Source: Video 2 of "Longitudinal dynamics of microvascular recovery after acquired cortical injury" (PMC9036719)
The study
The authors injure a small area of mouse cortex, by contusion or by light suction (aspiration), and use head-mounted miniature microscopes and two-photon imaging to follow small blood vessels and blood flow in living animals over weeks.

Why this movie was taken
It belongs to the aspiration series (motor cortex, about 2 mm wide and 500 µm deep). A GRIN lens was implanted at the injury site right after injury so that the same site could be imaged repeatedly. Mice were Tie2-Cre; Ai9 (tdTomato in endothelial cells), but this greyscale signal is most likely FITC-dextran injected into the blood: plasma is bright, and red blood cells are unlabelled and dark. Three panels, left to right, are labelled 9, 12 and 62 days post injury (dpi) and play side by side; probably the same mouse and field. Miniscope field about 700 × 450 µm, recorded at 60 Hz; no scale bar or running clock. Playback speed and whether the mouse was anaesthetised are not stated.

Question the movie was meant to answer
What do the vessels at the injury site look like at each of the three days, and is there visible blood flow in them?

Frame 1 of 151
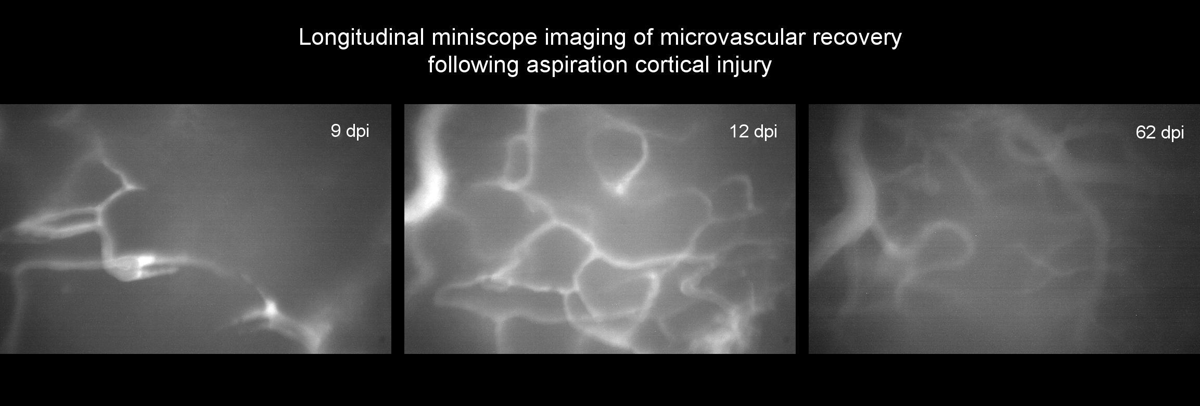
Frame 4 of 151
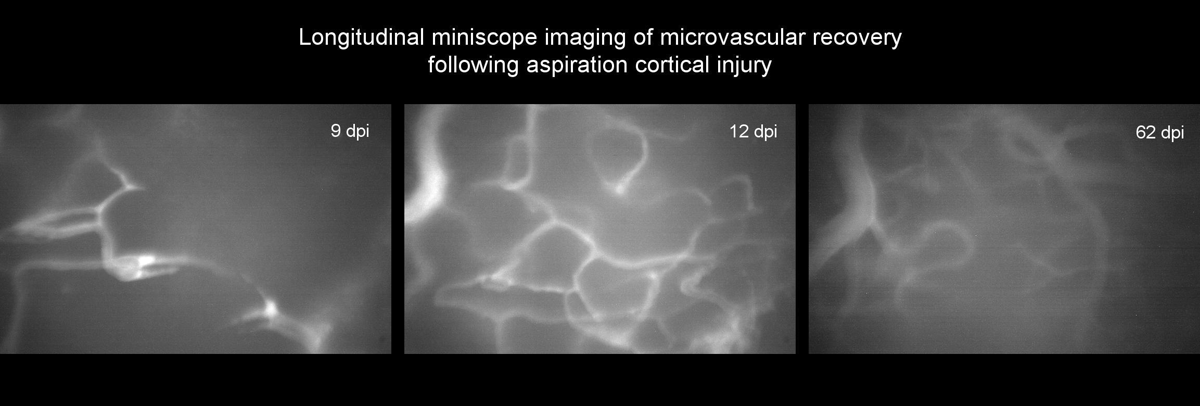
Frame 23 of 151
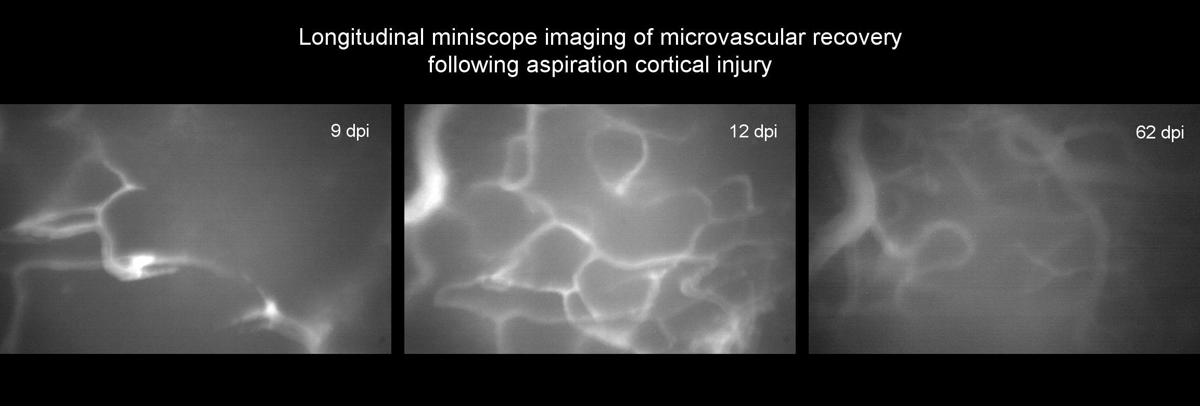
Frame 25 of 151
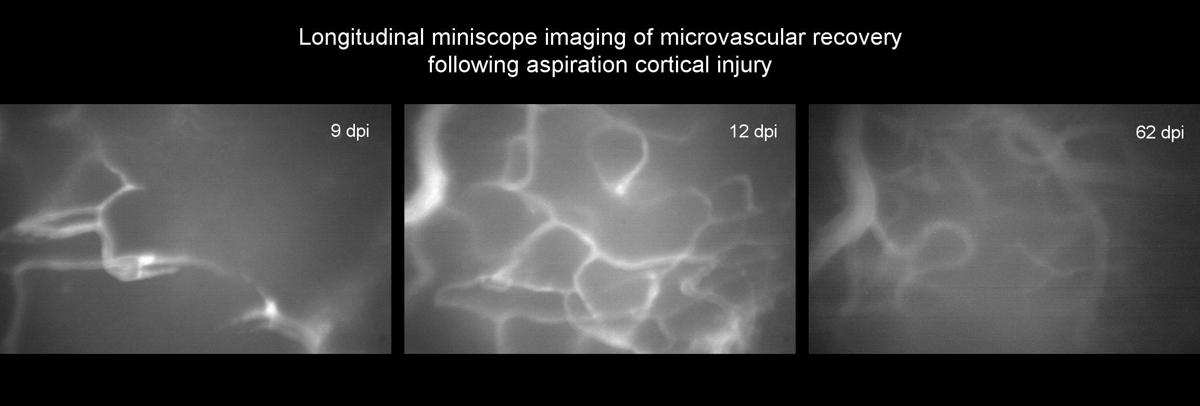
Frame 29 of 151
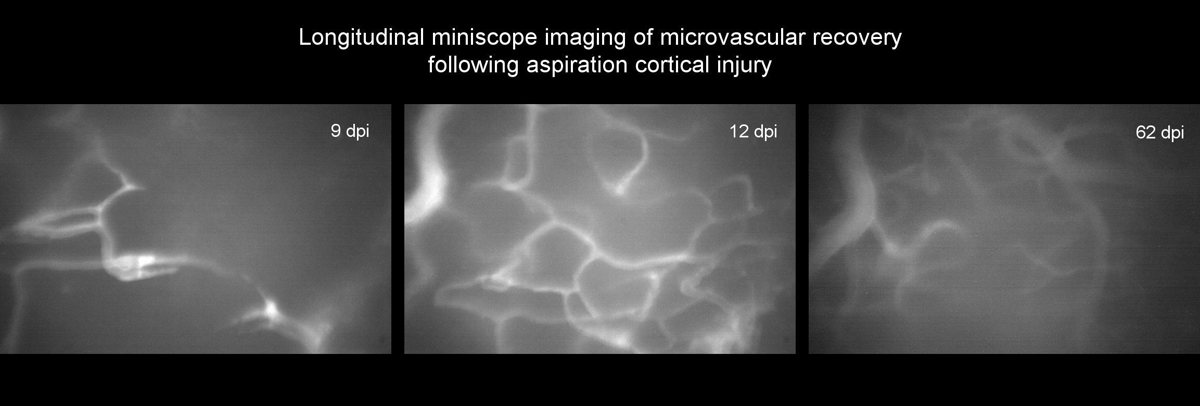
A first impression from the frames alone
Small lens-shaped ring with a dark core at the fork: possible intussusceptive pillar or tiny duplicate channel. The close-ups show a small elongated ring against the fork, with bright margins around a dark slit. It keeps its shape throughout (clear in frames 9, 26, 108 and 112). The notes do not explain it. A fixed dark core cannot be a passing red cell. It fits a vessel split in two around a tissue pillar, as in intussusceptive angiogenesis known from other tissues, or a tight microloop, or two vessels crossing in projection. It lies where red cells crowd before the reversal, so it could add resistance there; that link is inference.

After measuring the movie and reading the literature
Tiny vessel ring is probably a tight bend
A small ring in regrowing mouse brain vessels, which looked as if one vessel might be splitting in two, is better explained as a vessel doubling back beside itself, because blood patterns reach its two sides one after the other.

The test that would settle this, a two-photon z-stack with labelled endothelium, cannot be run on this movie. What follows concerns one ring in one mouse.

At 12 days after aspiration injury a small lens-shaped ring lies beside the left-hand fork of the polygon's lower side. It is real. Its dark slit is darker than its lower margin in 151 of 151 frames and does not come from drift. The slit is shallow, about 27 x 5 um, near the limit of this wide-field view.

The first reader offered a tissue pillar splitting one vessel, a tight microloop, or two vessels crossing. Blood flow helps to choose. If one vessel were split around a pillar, the same blood pattern should run along both sides in the same direction. Instead patterns leave the fork leftward along the upper margin, reach the corner about 0.9 frame later and go on up the outgoing limb. The limb follows the fork in 11 of 13 events, and the fork precedes the limb in 13 of 15. The left vessel leads the fork by about one frame on average, and in 8 of 13 events. Masking the strongest events leaves all these peaks in place. The bright bridge that seems to close the ring carries only the left vessel's pattern. A larger open loop in the same panel gives the same kind of one-after-another signature.

Several results limit this. The strict order left, fork, corner was seen in only 4 of 11 events, just above the shuffled 95th percentile of 3. The lower margin's own direction is unresolved, so its role as feeding limb is inferred. No clean split-and-rejoin vessel was found to prove that parallel flow would be recognised. I therefore put the bend at about 78%, overlap in projection at about 14% and a pillar at about 5%. In the first two, the slit is simply a gap between vessels.

The link to the flow reversal is untested; the side vessel's signal correlates only weakly with the fork. A smaller dark-cored spot at the neighbouring loop's right fork behaves like two crossing vessels.

The paper already draws this loop: Fig. 3A traces it at 12 dpi and a matching mesh at 18 dpi, but not at 21 or 24 dpi, and the text says small loops proliferate and are later pared. Loop pruning after bidirectional flow is known in zebrafish brain, and larger meshes there arise mainly by sprouting, not from pillars. Only the order of flow through this one loop is added here. The finding is ordinary.

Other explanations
1) Intussusceptive pillar between the two visible margins, about 5%. Parallel channels should lead in the same direction from split to rejoining; the upper margin instead lags the fork and runs leftward. Untested: any endothelial column. A 5 um wide, 27 um long slit is larger than a single pillar (usually 1-2.5, at most 4 um), but size does not exclude a late fused slit. 2) Overlap in projection of vessels at different depths, not one continuous bend, about 14%. For: the lower margin's direction is unresolved and only 4 of 11 events show the whole order. Against: left vessel and fork are correlated well above null (r 0.61 at about -1 frame). It also makes the slit a gap between vessels. 3) Adherent cell or clot, about 2%: slit present in 151 of 151 frames and separating signals about 1.3 frames apart. 4) Compression, drift or sharpening artefact, about 1%. The alternative dark-cored spot at (637,312) looks like two vessels crossing: horizontal to right branch r=0.63 at lag 1; steep to lower-left branch r=0.51 at lag 2; r about 0.18 between them.

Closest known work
Nearest, opened: PMC9036719 (source), which draws this loop and reports small loops that are later pruned. Left as new: only the order in which blood patterns pass this one loop, and hence the reading as a bend. PMC10706262 (passages opened): zebrafish tail vein plexus, separates pillars (<=4 um) from larger meshes formed mainly by sprouting; other tissue, cellular resolution. PMC3419171 (passages opened): zebrafish midbrain, pruning favours loop segments, often with bidirectional flow before (14/20); resembles the reversing side vessel, but developmental. PMC6026200, PMC8175082, PMC8669669: abstracts only. Three searches found no paper on intussusception in injured cortex; weak evidence of absence.

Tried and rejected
Parallel split around a pillar: not supported for the two visible margins. Event-by-event strict order: only 4 of 11, so I do not claim the whole path is shown in single events. Parallel-flow control: two other meshes gave no clean split-and-rejoin case. Worry that a few strong events drive the result: masked, peaks unchanged. First slit measure misplaced and replaced. Ring as added resistance causing the reversal: untested, no pressure or speed measured; the side vessel correlates weakly with the fork (r at most 0.30). Spot at (637,312): crossing vessels. No absolute speeds; playback rate unknown.

